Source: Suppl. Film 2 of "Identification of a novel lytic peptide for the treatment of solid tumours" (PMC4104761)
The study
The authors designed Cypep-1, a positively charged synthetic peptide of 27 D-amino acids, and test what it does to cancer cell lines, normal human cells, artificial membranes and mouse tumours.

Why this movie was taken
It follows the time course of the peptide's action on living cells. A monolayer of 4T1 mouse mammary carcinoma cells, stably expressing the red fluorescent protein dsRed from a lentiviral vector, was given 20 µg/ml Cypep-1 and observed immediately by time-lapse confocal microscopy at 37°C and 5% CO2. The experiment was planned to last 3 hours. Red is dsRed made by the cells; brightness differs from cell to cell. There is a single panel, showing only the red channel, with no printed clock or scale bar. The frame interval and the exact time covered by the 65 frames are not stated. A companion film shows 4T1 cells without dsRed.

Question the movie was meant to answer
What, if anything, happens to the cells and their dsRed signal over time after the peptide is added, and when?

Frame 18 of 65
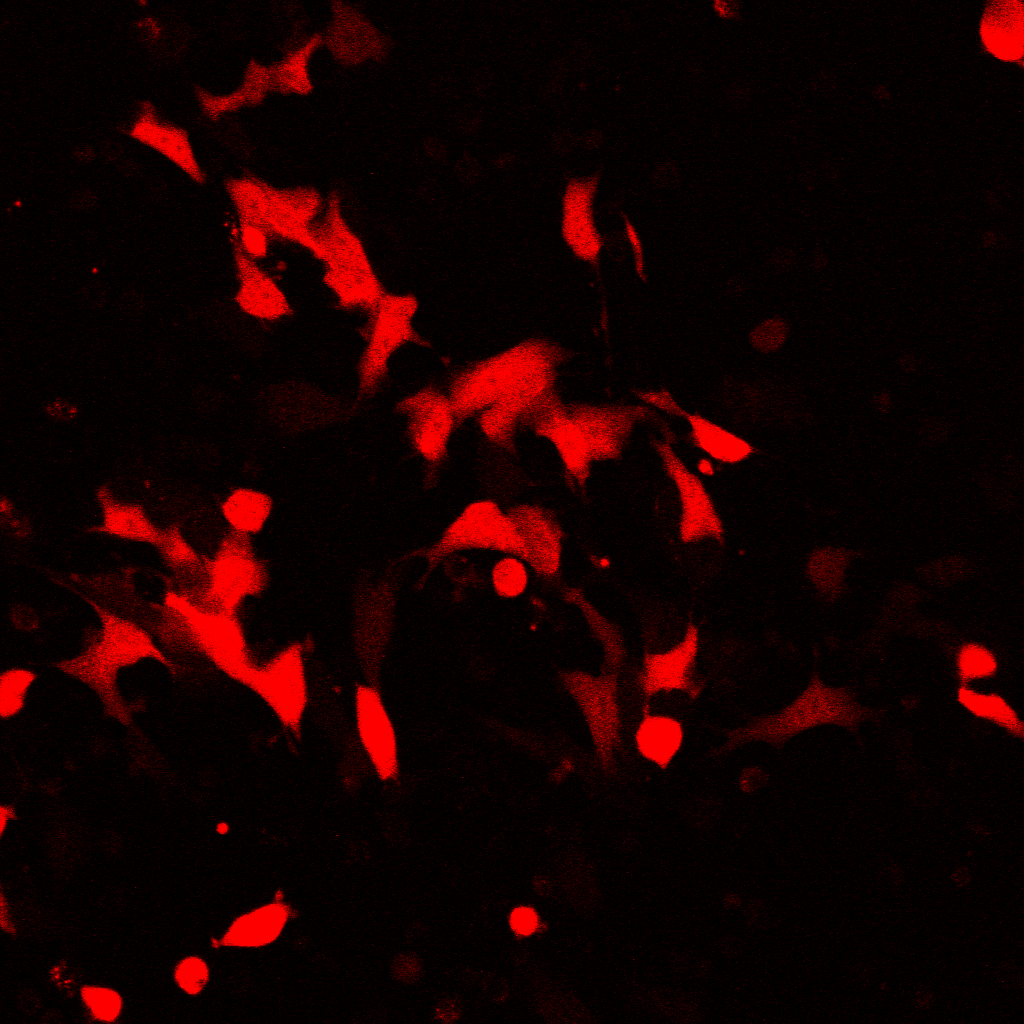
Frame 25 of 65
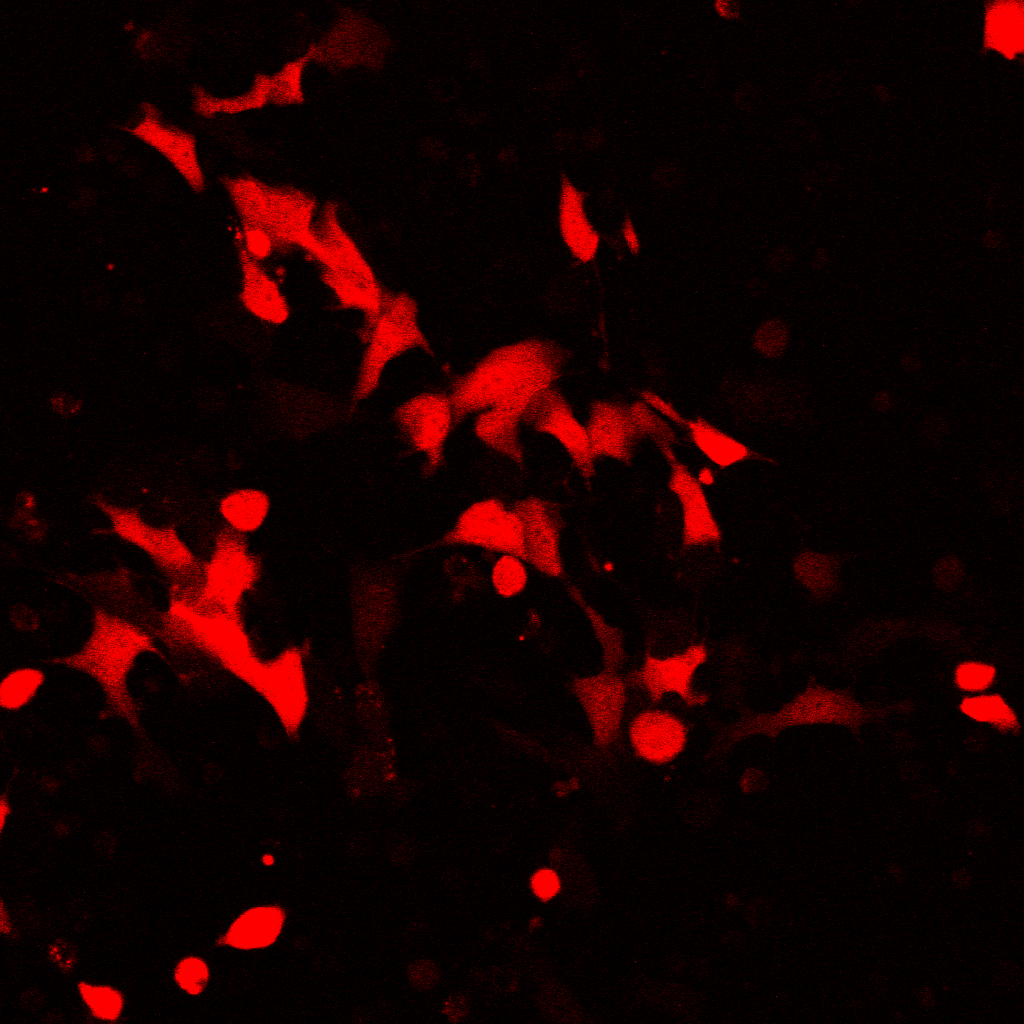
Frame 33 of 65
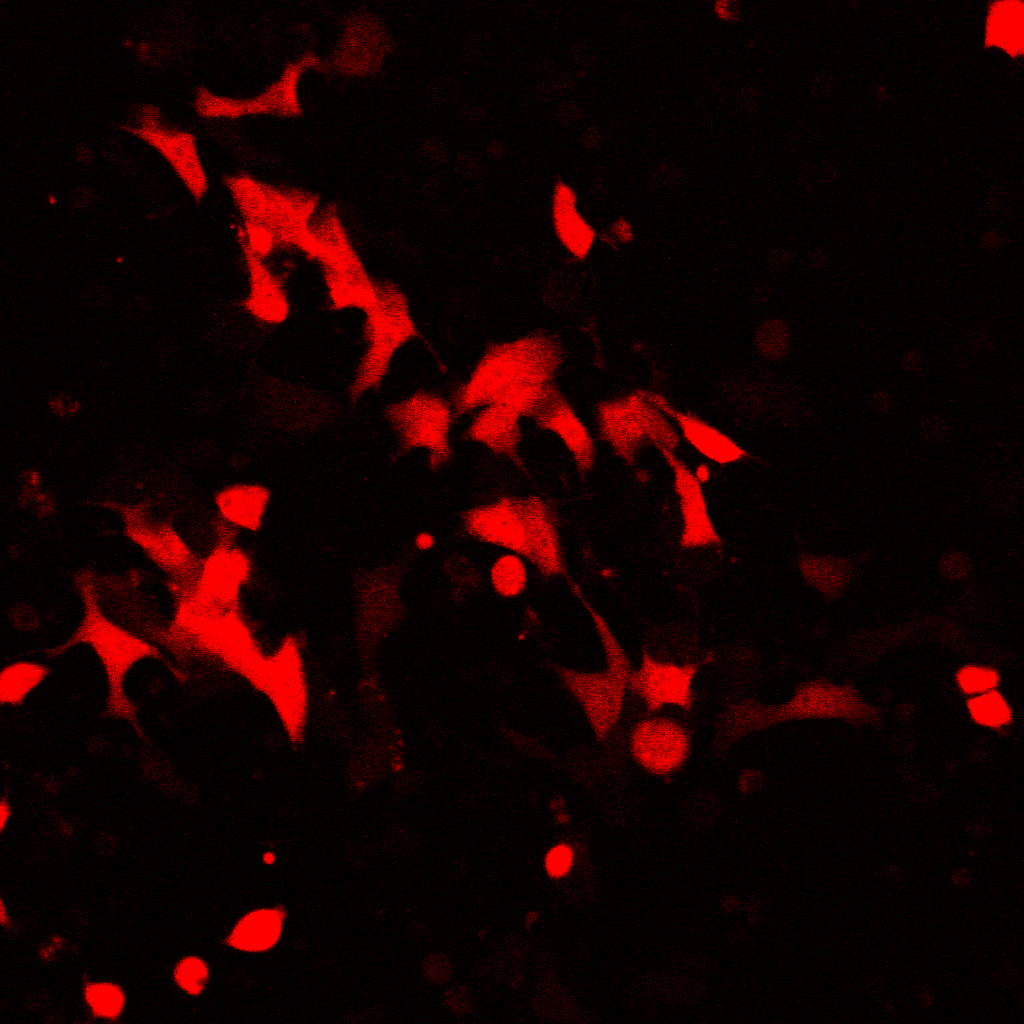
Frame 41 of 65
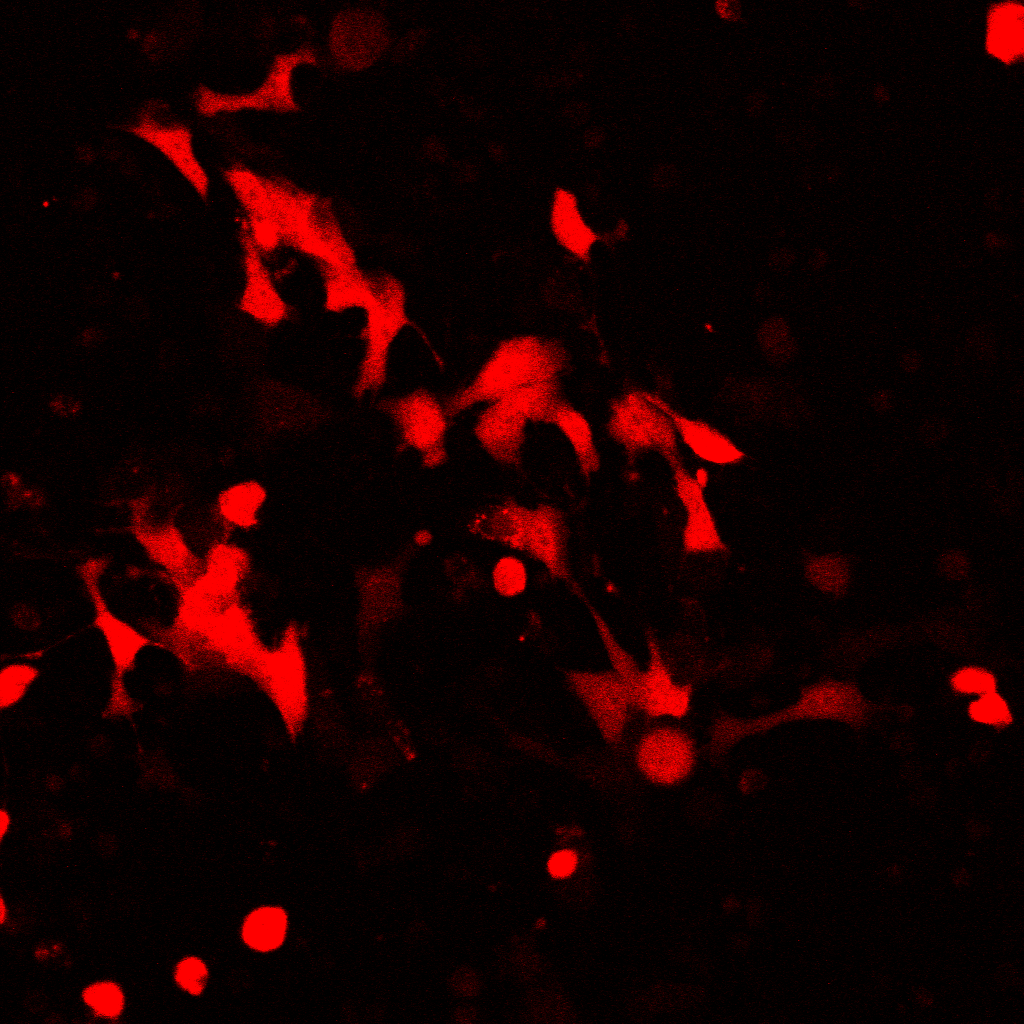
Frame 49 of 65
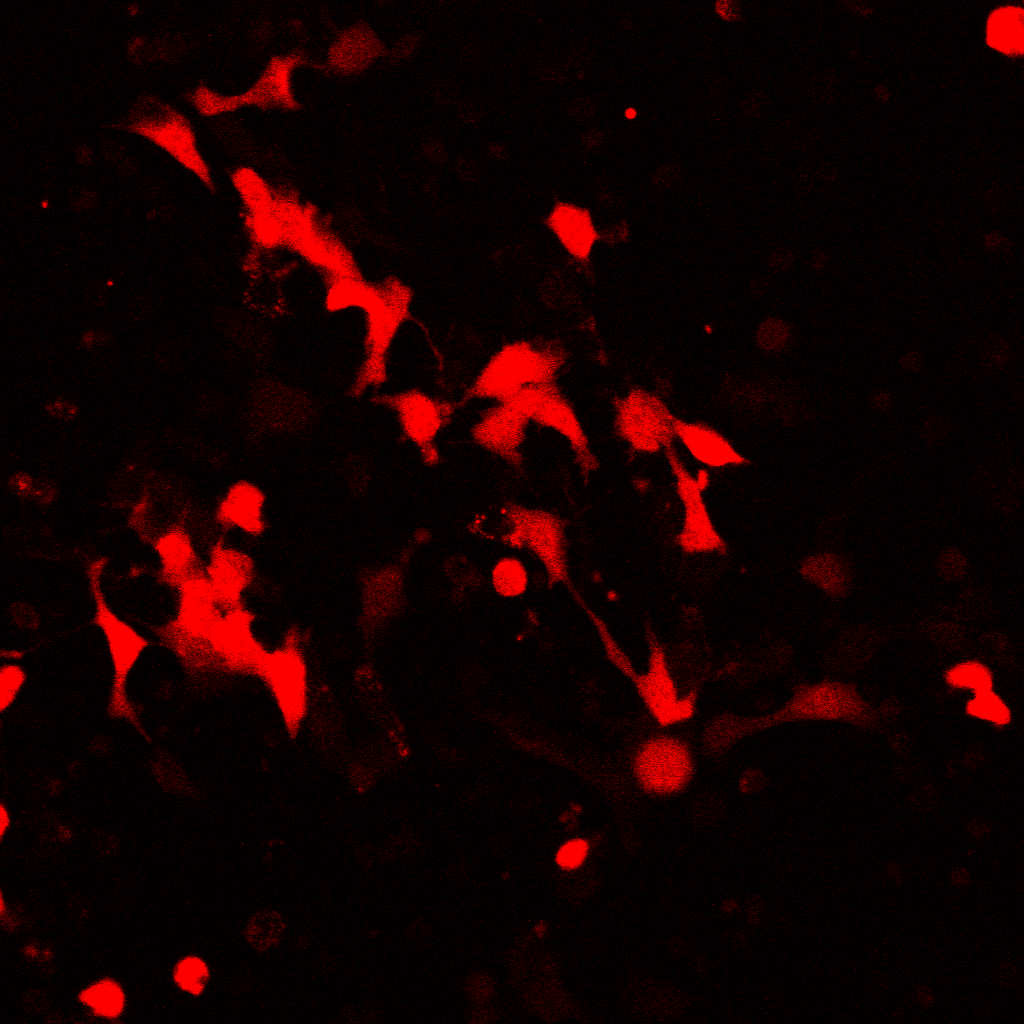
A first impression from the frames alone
One cell swells into a stable dsRed-filled sphere and neither bursts nor divides. Seen: the spindle rounds up, widens and dims from saturation by about frames 24-28, then keeps nearly the same size and signal for over 35 frames while shifting slightly in place. Nearby cells empty abruptly in the same bath. Inference: this is a different injury route, possibly ion and water entry through pores too small for dsRed until volume stabilises. Mitotic rounding with arrest also produces a stable sphere, and detachment or a focal change could cause the dimming. A plateau needs an explanation, such as membrane reserves, pore closure or osmotic balance.

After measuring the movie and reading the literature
Peptide-treated cell swells but stays red
After a membrane-damaging peptide was added, one tumour cell rounded up, suddenly swelled, turned granular and still held red protein at the end of the film, while five other cells in the same field lost most of theirs within one to three frames.

What cannot be tested comes first. There is no untreated field, dye, depth stack or chromatin marker, so cause, death and pore size remain inference. Everything below rests on one cell.

The first reader's observation holds, with a correction. The spindle shrinks into a small ball over frames 8-20; it does not widen while rounding. Between frames 21 and 22 it suddenly expands. Its radius rises from 23 to 27 pixels, about 1.6-fold in volume if spherical, and its red signal drops out of saturation to about 200. Both then stay flat to frame 65. From frame 23, concentration times volume varies by only about 10%, so dilution without measurable loss fits. Earlier frames are clipped, and a fit to the cell's edge could not recover the starting brightness. A partial leak during the first jump is not excluded. A nearby ball stays sharp and equally bright, which argues against whole-field bleaching or focus drift, though the sphere's own edge blurs.

The companion film proved to be the transmitted-light view of the same field. There the cell is smooth until frame 21, loses its dark rim at 22 and is coarsely granular by 24. Swelling and the change of texture thus begin together. No chromatin plate appears, so mitotic arrest is poorly supported.

Five other cells lose most of their red within one to three frames, so loss is measurable here. Texture does not divide cells cleanly: it rose clearly in only two of those five. One of the five, the teardrop, widened before emptying, but its measured area fell as it dimmed. That one cell hints that the sphere follows the common route and stalls; it does not show it. At least three compact granular bodies also keep dsRed, so set cytoplasm is a serious rival to small pores.

The paper reports only abrupt leakage; the ball sits unmarked in Figure 3C. Figure 1 shows holes and disintegration at a higher dose, with no labelled swollen stage. The Discussion already proposes that small molecules pass before lysis. The nearest paper, on the peptide VI-17, documents swelling before rupture through small pores in cancer cells; pyroptosis and ferroptosis show the same order. What is left is one cell caught swollen with its fluorescent protein inside: a new case of a known kind. My search covered open papers only.

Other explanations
DsRed retained because cytoplasm gelled or coagulated (about 20%): fits the granular look; at least 3 compact granular bodies, near (509,577), (190,974), (106,998), stay dsRed-bright. Against: the sphere is evenly filled and dilutes. Test needed: FRAP or dye entry; cannot be run.
Partial leak during frames 21-23, then resealing or osmotic balance (about 15%): cannot be separated because of clipping.
Cell lifting or focal change (about 15%): edge blurs. Against: cross-section grows, transmitted-light texture changes at the same frame, nearby ball stays sharp. Needs a z-stack.
Mitotic rounding and arrest (about 7%): fits frames 8-20. Against: averaged dsRed shows no chromatin plate and transmitted light shows whole-cell granulation. No chromatin marker. 'Does not divide' carries little weight in a film this short.
Peptide-independent death: no untreated field; cannot be excluded and cuts across the others. Percentages are judgements.

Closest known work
Nearest, PMC8363616 (opened, passages): cationic peptide VI-17 causes swelling, blebbing and rupture in liver cancer cells; graded PEG places its pores between PEG1000 and PEG2000. Same: anticancer peptide, swelling before rupture, small pores. Left as new: one single cell, another peptide, holding a fluorescent protein on a swollen plateau.
PMC6294780 (opened, passages): pyroptotic macrophages swell up to 50% before rupture and protein permeability; same order, different trigger.
PMC8167089 (opened, passages): ferroptosis, nanometre pores, rounding and a swelling bleb before breakdown, delayed by osmoprotectants.
PMC3968744 (opened, passages): defensin NaD1 gives large blebs on tumour cells that do not retract over 20 min, but with 40 kDa dextran entry and 140 kDa LDH release.
PMC10657445 (opened, passages): swelling activates NINJ1; a further activation step is needed to permeabilise.
PMC5571175 (opened, passages): melittin turns red cells into spherocytes, then haemoglobin leaks.

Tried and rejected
Bounding dsRed before swelling with a clipped-edge fit: failed, peak and blur are interchangeable; 'kept nearly all its protein through the swelling' is withdrawn. Censored-core fits at frames 14-22 also unreliable. Granulation as a marker of death shared by all cells: came out against, 2 of 5. Teardrop as a clear swell-then-empty example: mixed, area falls as it dims. Edge test on the reference ball failed at frames 25 and 30, where it merged with a neighbour. A second control window fell on background and was discarded. Uniqueness of retention: rejected, at least three compact granular bodies also stay red. Frame interval: not stated; Figure 3C labels imply at most about 0.5 min per frame, so a 36-frame plateau of under 20 minutes, but those labels look inconsistent.

